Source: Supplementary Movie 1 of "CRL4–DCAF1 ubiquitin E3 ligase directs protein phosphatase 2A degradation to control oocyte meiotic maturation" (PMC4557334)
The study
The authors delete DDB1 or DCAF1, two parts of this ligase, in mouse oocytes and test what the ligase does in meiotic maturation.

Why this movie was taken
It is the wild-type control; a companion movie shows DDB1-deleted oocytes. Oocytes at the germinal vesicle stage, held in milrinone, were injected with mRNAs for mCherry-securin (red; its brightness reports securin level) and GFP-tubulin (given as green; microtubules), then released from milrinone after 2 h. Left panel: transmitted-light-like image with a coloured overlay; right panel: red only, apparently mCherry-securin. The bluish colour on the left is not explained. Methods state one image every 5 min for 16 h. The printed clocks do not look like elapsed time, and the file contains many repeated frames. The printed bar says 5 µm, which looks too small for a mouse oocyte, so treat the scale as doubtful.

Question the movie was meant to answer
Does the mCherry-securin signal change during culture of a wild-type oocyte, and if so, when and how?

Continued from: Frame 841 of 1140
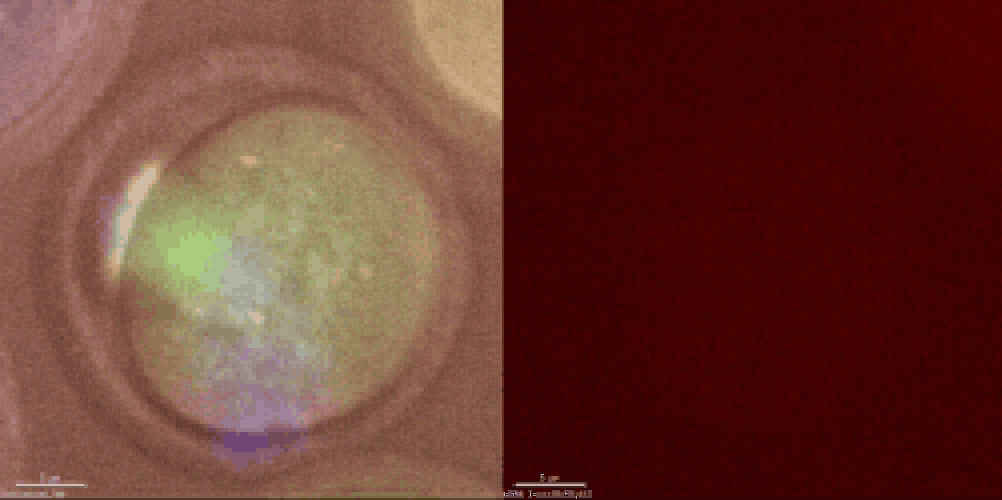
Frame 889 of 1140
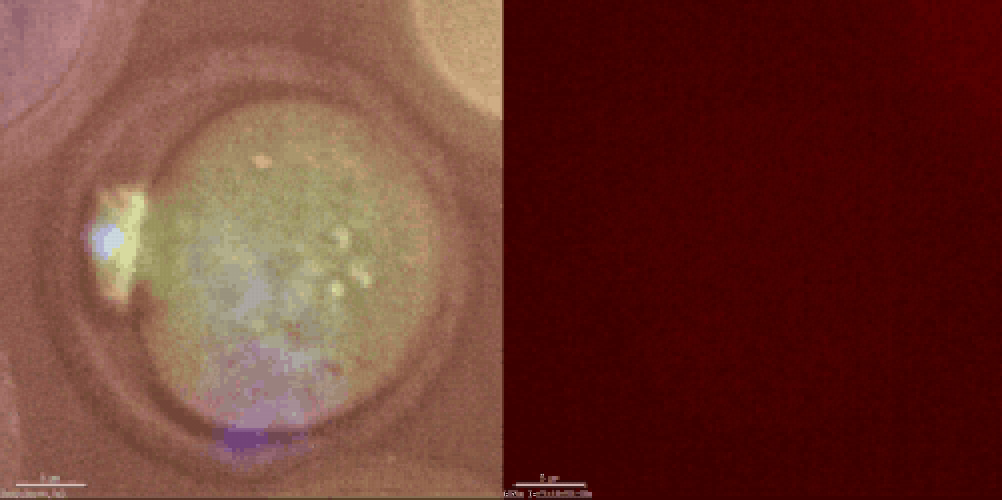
The oocyte is completing the asymmetric first division: one set of homologues now sits in a recognisable first polar body, the other stays inside. Over about 40 minutes by the clock, to near 12 h 20 min, the faint chromatin label outside the crescent condenses into a compact, bright spot, mostly within the first 25 minutes. The crescent later thickens into a small cap, which strongly supports my polar-body reading.

GFP-tubulin inside the oocyte is strong at first, then shrinks toward the cap and fades, while signal appears in the cap itself. Central-spindle microtubules are probably being disassembled and bundled at the division site as CDK1 activity falls. The oocyte's edges draw in beside the cap, as actomyosin constriction would do, but abscission cannot be resolved. Inner chromatin becomes diffuse, perhaps out of focus, and no meiosis II spindle is recognisable yet.

mCherry-securin's steep fall slows: it loses about another 20% of what little remained and ends at roughly a third of its level at 11 h. The residue may be mostly autofluorescence, in which case almost all the reporter has been destroyed.

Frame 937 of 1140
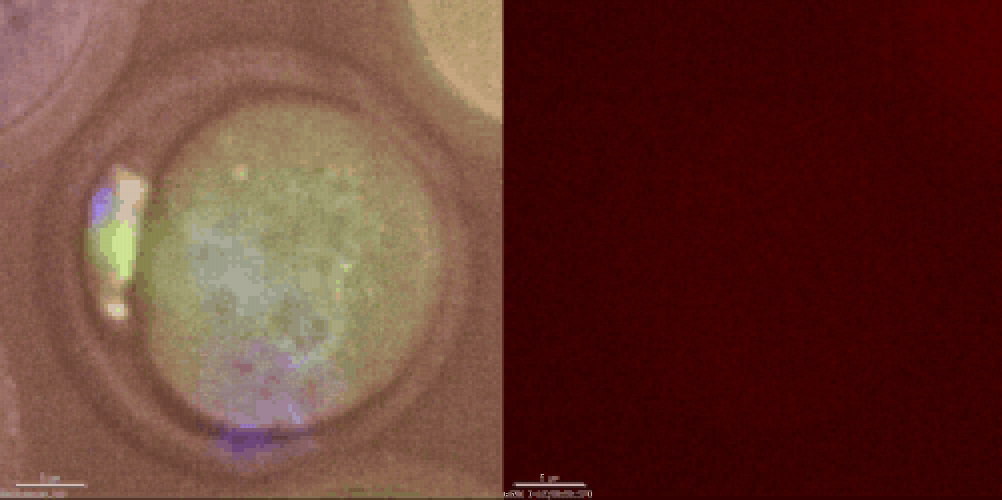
The oocyte has finished, or nearly finished, separating from its first polar body and should be entering meiosis II. Over about 40 minutes by the clock, to near 13 h, its edge rounds up and the drawn-in notches beside the cap largely disappear, as cortical tension would do once the furrow closes. GFP-tubulin haze still lies under the cortex there, so a midbody link cannot be excluded.

Inside the polar body, the chromatin label stays central for about 20 minutes. It then shifts toward one end, while GFP-tubulin changes from a strip facing the oocyte to a compact central lobe. Microtubules are probably leaving the division site and reorganising, although rotation of the polar body could also contribute.

The retained chromatin remains a diffuse patch near the division site. The neighbouring tubulin could belong to a forming meiosis II spindle, but no bipolar shape is resolved. mCherry-securin stays near background, showing no detectable reaccumulation.

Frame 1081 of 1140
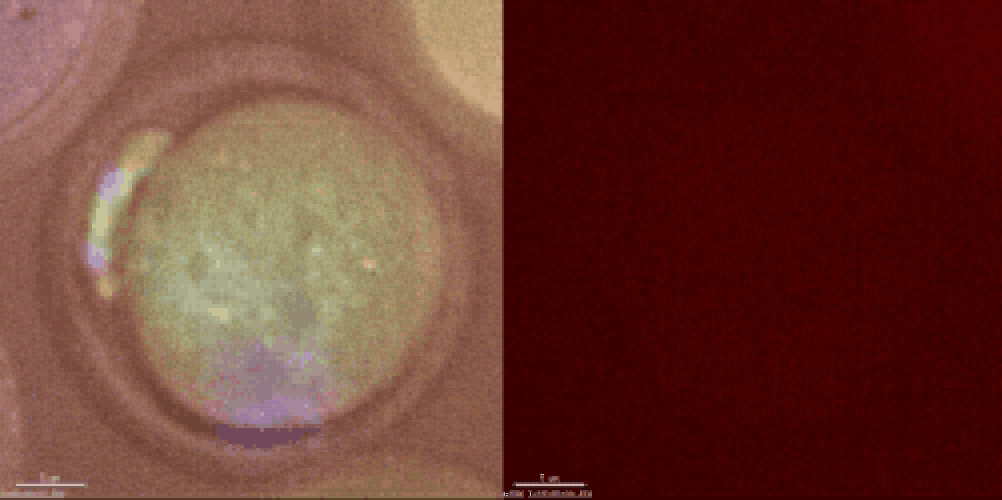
The oocyte has probably settled into meiosis II arrest, while its polar body is still rearranging its contents. Over about two hours by the clock, to near 15 h, the polar body's chromatin label moves from one end to the other within the first 40 minutes, then spreads out. In the last 20 minutes or more it appears as two patches flanking GFP-tubulin. The polar-body chromosomes may be separating on residual microtubules, but rotation of a flat body holding scattered chromosomes could look the same. The end-to-end switch favours rotation more than I allowed at frame 937.

The polar body also tilts and slides along the round oocyte, and the subcortical tubulin haze beside it fades early. It is therefore probably detached or only loosely tethered.

Inside the oocyte, a small patch of chromatin-like label and GFP-tubulin beneath the polar body sharpens briefly, from about 13 h 50 min to 14 h 20 min, then blurs again. It could be the meiosis II spindle passing through focus, but no two poles are resolved. mCherry-securin stays at its low level, with no trend beyond noise; the reaccumulation expected in meiosis II is not detectable here.

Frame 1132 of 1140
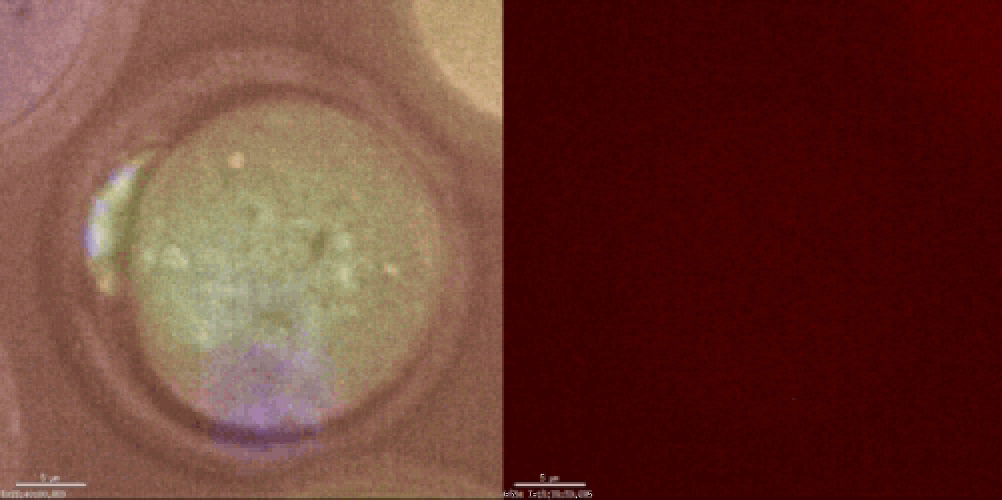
The oocyte remains in what is probably meiosis II arrest: over about 40 minutes by the clock, to near 15 h 40 min, it stays round and undivided, while its polar body keeps changing shape. During the first 20 minutes or so, the polar body's two chromatin patches spread into several along its outer face, with GFP-tubulin on the side toward the oocyte, and this arrangement then persists. At the same time the flat body thickens and shortens, its far end tapering. Scattered chromosomes in a turning or rounding body explain this better than two separating sets, so it weakens the chromosome-separation idea I raised at frame 1081.

Inside the oocyte, vesicles regroup, probably by cytoskeletal transport. GFP-tubulin and any retained chromatin stay too diffuse to show a meiosis II spindle, which may lie out of focus.

mCherry-securin stays near its post-division floor, with no detectable recovery. APC/C may still be removing it as fast as it is made, or little injected mRNA may still be translated; the movie cannot separate these.

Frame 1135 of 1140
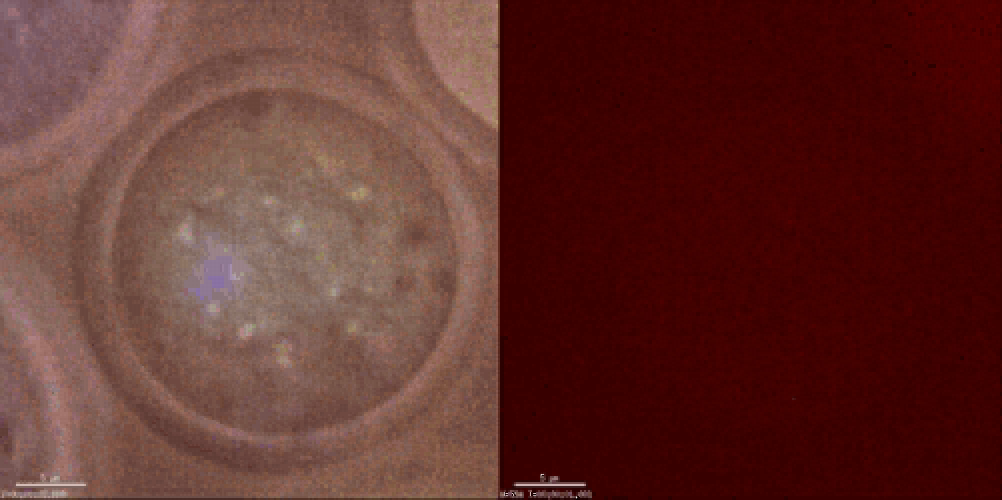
The oocyte has not reversed its division: the clock drops from near 15 h 40 min to about zero, so the movie has restarted and the same cell is shown again before anaphase I. The polar body is gone, and one compact, off-centre chromatin-like patch lies inside an undivided oocyte, as in the opening frames. Nothing new happened over this interval.

The jump does allow a start-to-end comparison. The late oocyte has much stronger GFP-tubulin signal throughout its cytoplasm, probably because it translated the injected mRNA over the hours between, although focus or display scaling may contribute. It also looks smaller, with a wider space beneath the zona, but the opening was focused at a different level, so this need not be a real loss of volume.

The mCherry-securin panel has not restarted with the cell: it still holds the late, post-division image, so it must not be compared with this oocyte. Against the true opening image, the late oocyte's excess over the medium is about 60% lower, a net loss of reporter over the recording.

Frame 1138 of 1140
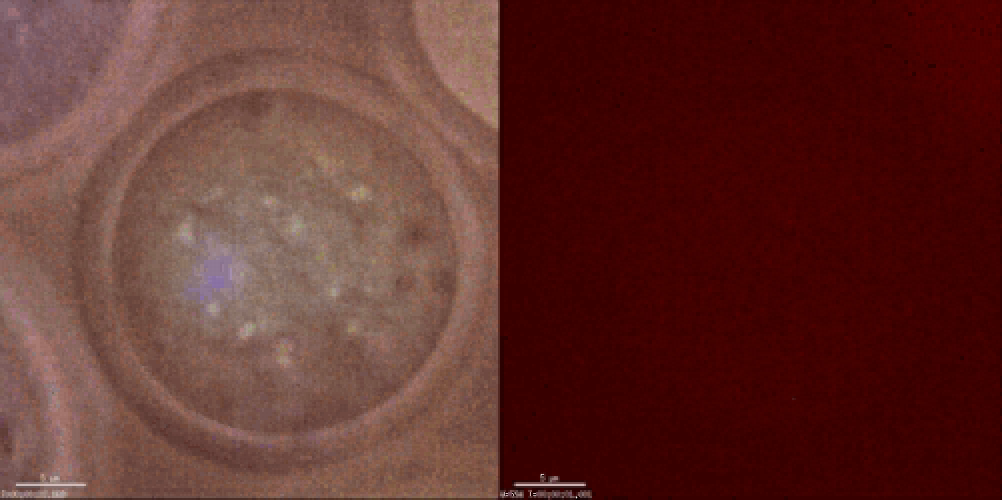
The oocyte does not change here: its chromatin-like patch, every vesicle and its smooth, undivided cortex stay in the same places while the clock remains near zero. Since vesicles shifted within minutes throughout the recording, such complete stillness means this is the opening time point held on screen, and the slight smoothing of texture is compression rather than cytoplasmic movement.

The mCherry-securin panel still carries the late image beside this opening oocyte, so it adds nothing on synthesis or destruction here. Across the whole movie, this wild-type oocyte built up a modest securin signal, aligned its chromosomes, entered anaphase I near 11 h 15 min by the clock and extruded a polar body. Its securin declined slowly over the preceding two hours or so, fell steeply between about 11 h and 11 h 40 min and did not recover. The fall and the division therefore coincide, as expected if APC/C destroys securin to release separase.

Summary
Removing milrinone lets CDK1–cyclin B rise, so the oocyte resumes meiosis and builds a spindle around linked homologues. Securin restrains separase until APC/C destroys it; cohesin cleavage then permits division. Times are from the printed clock, which may not start at release. At the start the oocyte is undivided, with off-centre, chromatin-like label; I could not see germinal vesicle breakdown. GFP-tubulin gathers around this label by about 3 h 20 min and forms two lobes, probably half-spindles, by 9 h 20 min. The spindle turns by roughly 30° between about 9 h 20 min and 11 h 10 min, with its outer end at the cortex. Chromatin begins to spread along the spindle and the cortex bulges near 11 h 15 min. Two chromatin sets separate over the next 25 minutes, and a polar body is recognisable by 12 h 20 min. It then rearranges while the oocyte stays undivided, probably in meiosis II arrest, though no second spindle is resolved. The file ends by replaying the opening.

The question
Yes: mCherry-securin changes, and its main fall coincides with division. Measured as excess over the surrounding medium, it is present at the start, rises by about a third by 2 h 40 min (partly, perhaps, through early focus shifts), and stays on a plateau to about 7 h 20 min. It then declines slowly, to about three quarters of its peak by 11 h. Between 11 h and 11 h 40 min it drops by nearly 60%, and by 12 h 20 min it settles at about a quarter of its peak, with no detectable recovery. Chromosome spreading and the cortical bulge, near 11 h 15 min, fall inside the steep phase. A neighbouring oocyte keeps its contrast through the drop, which argues against bleaching, illumination or display scaling. The most likely cause is APC/C-driven destruction, although destruction itself is not shown. In other mouse oocytes, securin loss likewise begins about two hours before separase becomes active (PMC8280194). The securin image refreshes only about every 20 minutes in this file, so finer order is unresolved. Rising background haze between 9 h 20 min and 11 h hides the decline by eye, and the replay at the end carries over the late securin image.

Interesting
The chromatin starts off-centre and stays about a quarter to a fifth of a diameter from the cortex until division, while the spindle turns. An eccentric nucleus may make long migration unnecessary. Confidence is moderate, since one focal plane misses depth. Three-dimensional imaging with and without actin inhibitors would test this.

In the companion movie, one DDB1-deleted oocyte also loses about half of its securin signal, between roughly 8 h and 10 h 40 min, yet extrudes no polar body and levels off at nearly half of its peak, against about a quarter here. Incomplete securin loss could leave separase restrained. Confidence is low, with one oocyte each and unknown autofluorescence; a separase activity sensor in mutant oocytes would test it.

After extrusion, the polar body's chromatin switches ends and spreads into several patches beside GFP-tubulin. Scattered chromosomes in a turning body are likelier than a second segregation. The rearrangement is fairly certain, its cause is not; high-resolution imaging of kinetochores and microtubules, with nocodazole applied after extrusion, could separate them.

